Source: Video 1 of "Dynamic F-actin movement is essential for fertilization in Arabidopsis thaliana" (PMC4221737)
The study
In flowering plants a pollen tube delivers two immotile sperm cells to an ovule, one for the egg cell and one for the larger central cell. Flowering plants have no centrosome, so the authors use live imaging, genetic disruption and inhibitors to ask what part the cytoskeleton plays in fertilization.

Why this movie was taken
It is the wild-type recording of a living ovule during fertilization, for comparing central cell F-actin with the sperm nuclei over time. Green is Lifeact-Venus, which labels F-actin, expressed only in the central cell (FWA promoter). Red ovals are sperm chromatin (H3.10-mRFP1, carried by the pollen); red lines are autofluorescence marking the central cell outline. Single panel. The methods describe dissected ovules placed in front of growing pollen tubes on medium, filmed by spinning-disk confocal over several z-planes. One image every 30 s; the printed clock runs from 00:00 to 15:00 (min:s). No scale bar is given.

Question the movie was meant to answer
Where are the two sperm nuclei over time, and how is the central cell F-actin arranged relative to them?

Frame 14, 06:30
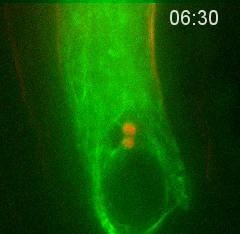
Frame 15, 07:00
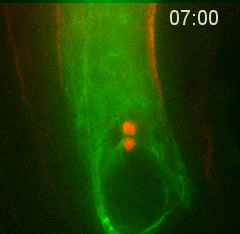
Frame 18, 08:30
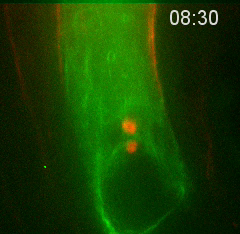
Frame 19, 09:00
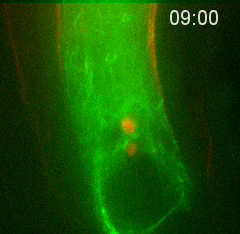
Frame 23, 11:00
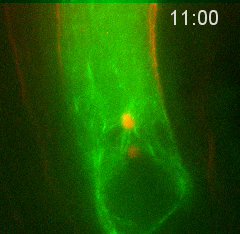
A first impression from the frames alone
The sperm nuclei start to separate minutes before a clear central cell actin array forms on the upper one. Seen: a gap opens at 06:30 and widens in successive frames. Strands converging on the upper nucleus are only clear from about 09:30 to 11:00. In the notes' measurements, the upper nucleus advances fastest at about 08:30-10:00, as the array takes shape, then only creeps once the array is clearest. Established: flowering plants lack centrosomes, and actin disruption blocks sperm nuclear migration in other flowering plants. Inference: there may be two phases. The first would be parting driven by membrane fusion, loss of sperm-sperm attachment or movement of the cell boundary, and the second transport coupled to actin. A peak in speed during assembly, rather than when the array is densest, would suggest that building or contracting the array does the work. Thin or out-of-focus filaments could have been missed earlier.

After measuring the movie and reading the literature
Sperm nuclei part before visible actin aster
In one living Arabidopsis ovule the two sperm nuclei start to part about three to four minutes before a clear actin array is visible around the nucleus bound for the central cell, an order the authors already give in a figure legend for what is visibly the same cell.

What cannot be tested here comes first: membrane fusion, egg-cell actin and first filament contact are not visible, and only two fertilisation movies exist, one image plane or projection each. The cause of the parting is therefore open.

In Video 1 the two sperm nuclei lie in the cleft between egg and central cell, close up by 03:00, rotate into line and part. Separation leaves its 11 px baseline at 06:00, with a clear gap at 06:30. Drift is too small to matter. Video 2 also shows the nuclei together, then parting.

A clear array comes later in Video 1. With the egg side left out, filament signal round the upper nucleus matches cytoplasm from 05:00 to 07:30 and stands out from about 09:30-10:00; the same measure finds cables at 03:30-04:00. The lag to a clear array is about 3-4 min, in one ovule. A lag to first contact is not shown: cables lie beside the pair before it parts, a strand flanks the upper nucleus at about 07:00-08:00, and published panel 3D shows one. In Video 2 the measure never rises above background although branched actin is visible, so it confirms nothing there.

The first reader's mechanism is weak. From 06 to 08 min the egg-bound nucleus moves 2.4 px/min against 1.15 for its sister; the first minute in Video 2 is similar, but the second is reversed. Egg actin is needed for migration inside the egg (Fig. 1G), so an actin-independent first phase does not follow. The upper nucleus slows at 10-12 min but reaches 2.9 px/min at 13:30-15:00, as fast as its earlier 2.5, and in Video 2 it never stalls. The link between array building and speed holds in one of two movies at most.

The best reading is the ordinary sequence: egg-bound nucleus into the egg, sister into the central cell, then actin gathering. Green round the upper nucleus rises smoothly during the parting, consistent with gradual entry, which is inferred.

The source paper gives this order in the Figure 3 legend for visibly the same cell. Its central-cell DN-ACTIN images show two distinct sperm nuclei with the central one stuck, a fixed-time version of the reader's proposed test. Tobacco in vitro fertilisation shows a wait before strand-based transport. What is left is a timing and an unequal first step, from two ovules. This is a measurement note, not a finding.

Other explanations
1) No real lag: thin or out-of-focus filaments touch the upper nucleus earlier. About 45%, compatible with the main explanation. For: early cables; strand beside the upper nucleus at about 07:00-08:00 and in Fig. 3D; compression blocks in green; the ridge measure misses the visible actin near the nucleus in Video 2. Against: null at 05:00-07:30 in Video 1 while detecting other cables.
2) Two phases, actin-independent parting then actin transport, for the central-cell nucleus. About 15-20%. For: DN-ACTIN endpoints. Against: the upper nucleus moves little at 06-08 min; egg actin is needed in the egg and unlabelled here; in Video 2 the upper nucleus is fastest in the second minute.
3) Building or contracting the array sets the speed. About 7%. For: the 08-10 min peak, 1 of 2 movies. Against: equal or faster advance at 13:30-15:00; no stall in Video 2 (0 of 1).
4) Focus or z movement shapes the apparent speed and filament clarity. About 25% as contributor. For: lower nucleus dims from about 200 to 120 between 08:30 and 09:00. Against: smooth in-plane separation.
5) Drift or display scaling makes the result. Under 3%.

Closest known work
Nearest: PMC4221737 (source, opened): same cell, same order. Left over: only the timing in minutes and the speeds.
PMC5320560 (opened, passages): tobacco sperm nucleus waits about 10 min at the entry point while cytoplasmic strands form, then migrates; maize leaves in 10-30 s; actin drugs stop migration. Same: delay then strand-based transport. Differs: in vitro, strands form before departure, no sister-nucleus parting.
PMC6491811 (opened, review, passages): restates entry, aster and inward actin movement; DN-ACTIN arrests the nucleus at the gamete fusion site.
PMC7317025 (opened, review, passages): cites rice work where actin convergence speeds up after sperm entry; different measure.
PMC8652256 (opened, passages): Agave actin mega-cable; says a link between aster and moving cables is not established.
PMC9953686 (opened, passages): nothing on parting time found.
Hamamura 2011, Ali 2020, Ohnishi & Okamoto 2017 seen only as citations, not opened; they may hold sperm nuclear timing or speeds.

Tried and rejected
Drift: cage-corrected rates are unchanged. Display scaling: removed by local normalisation. Bleed-through as the rising green: rises in the ring as well as the core relative to cytoplasm. Whole-annulus ridge as proof of early contact: the egg boundary contributes; repeated without the egg side. Video 2 ridge measure, with and without egg side: never above background, so no lag can be claimed there. Nucleus identity in Video 2 between 03:00 and 04:00 is ambiguous; both assignments give the same split. Matching of Fig. 3 panels to frames was judged by eye only.

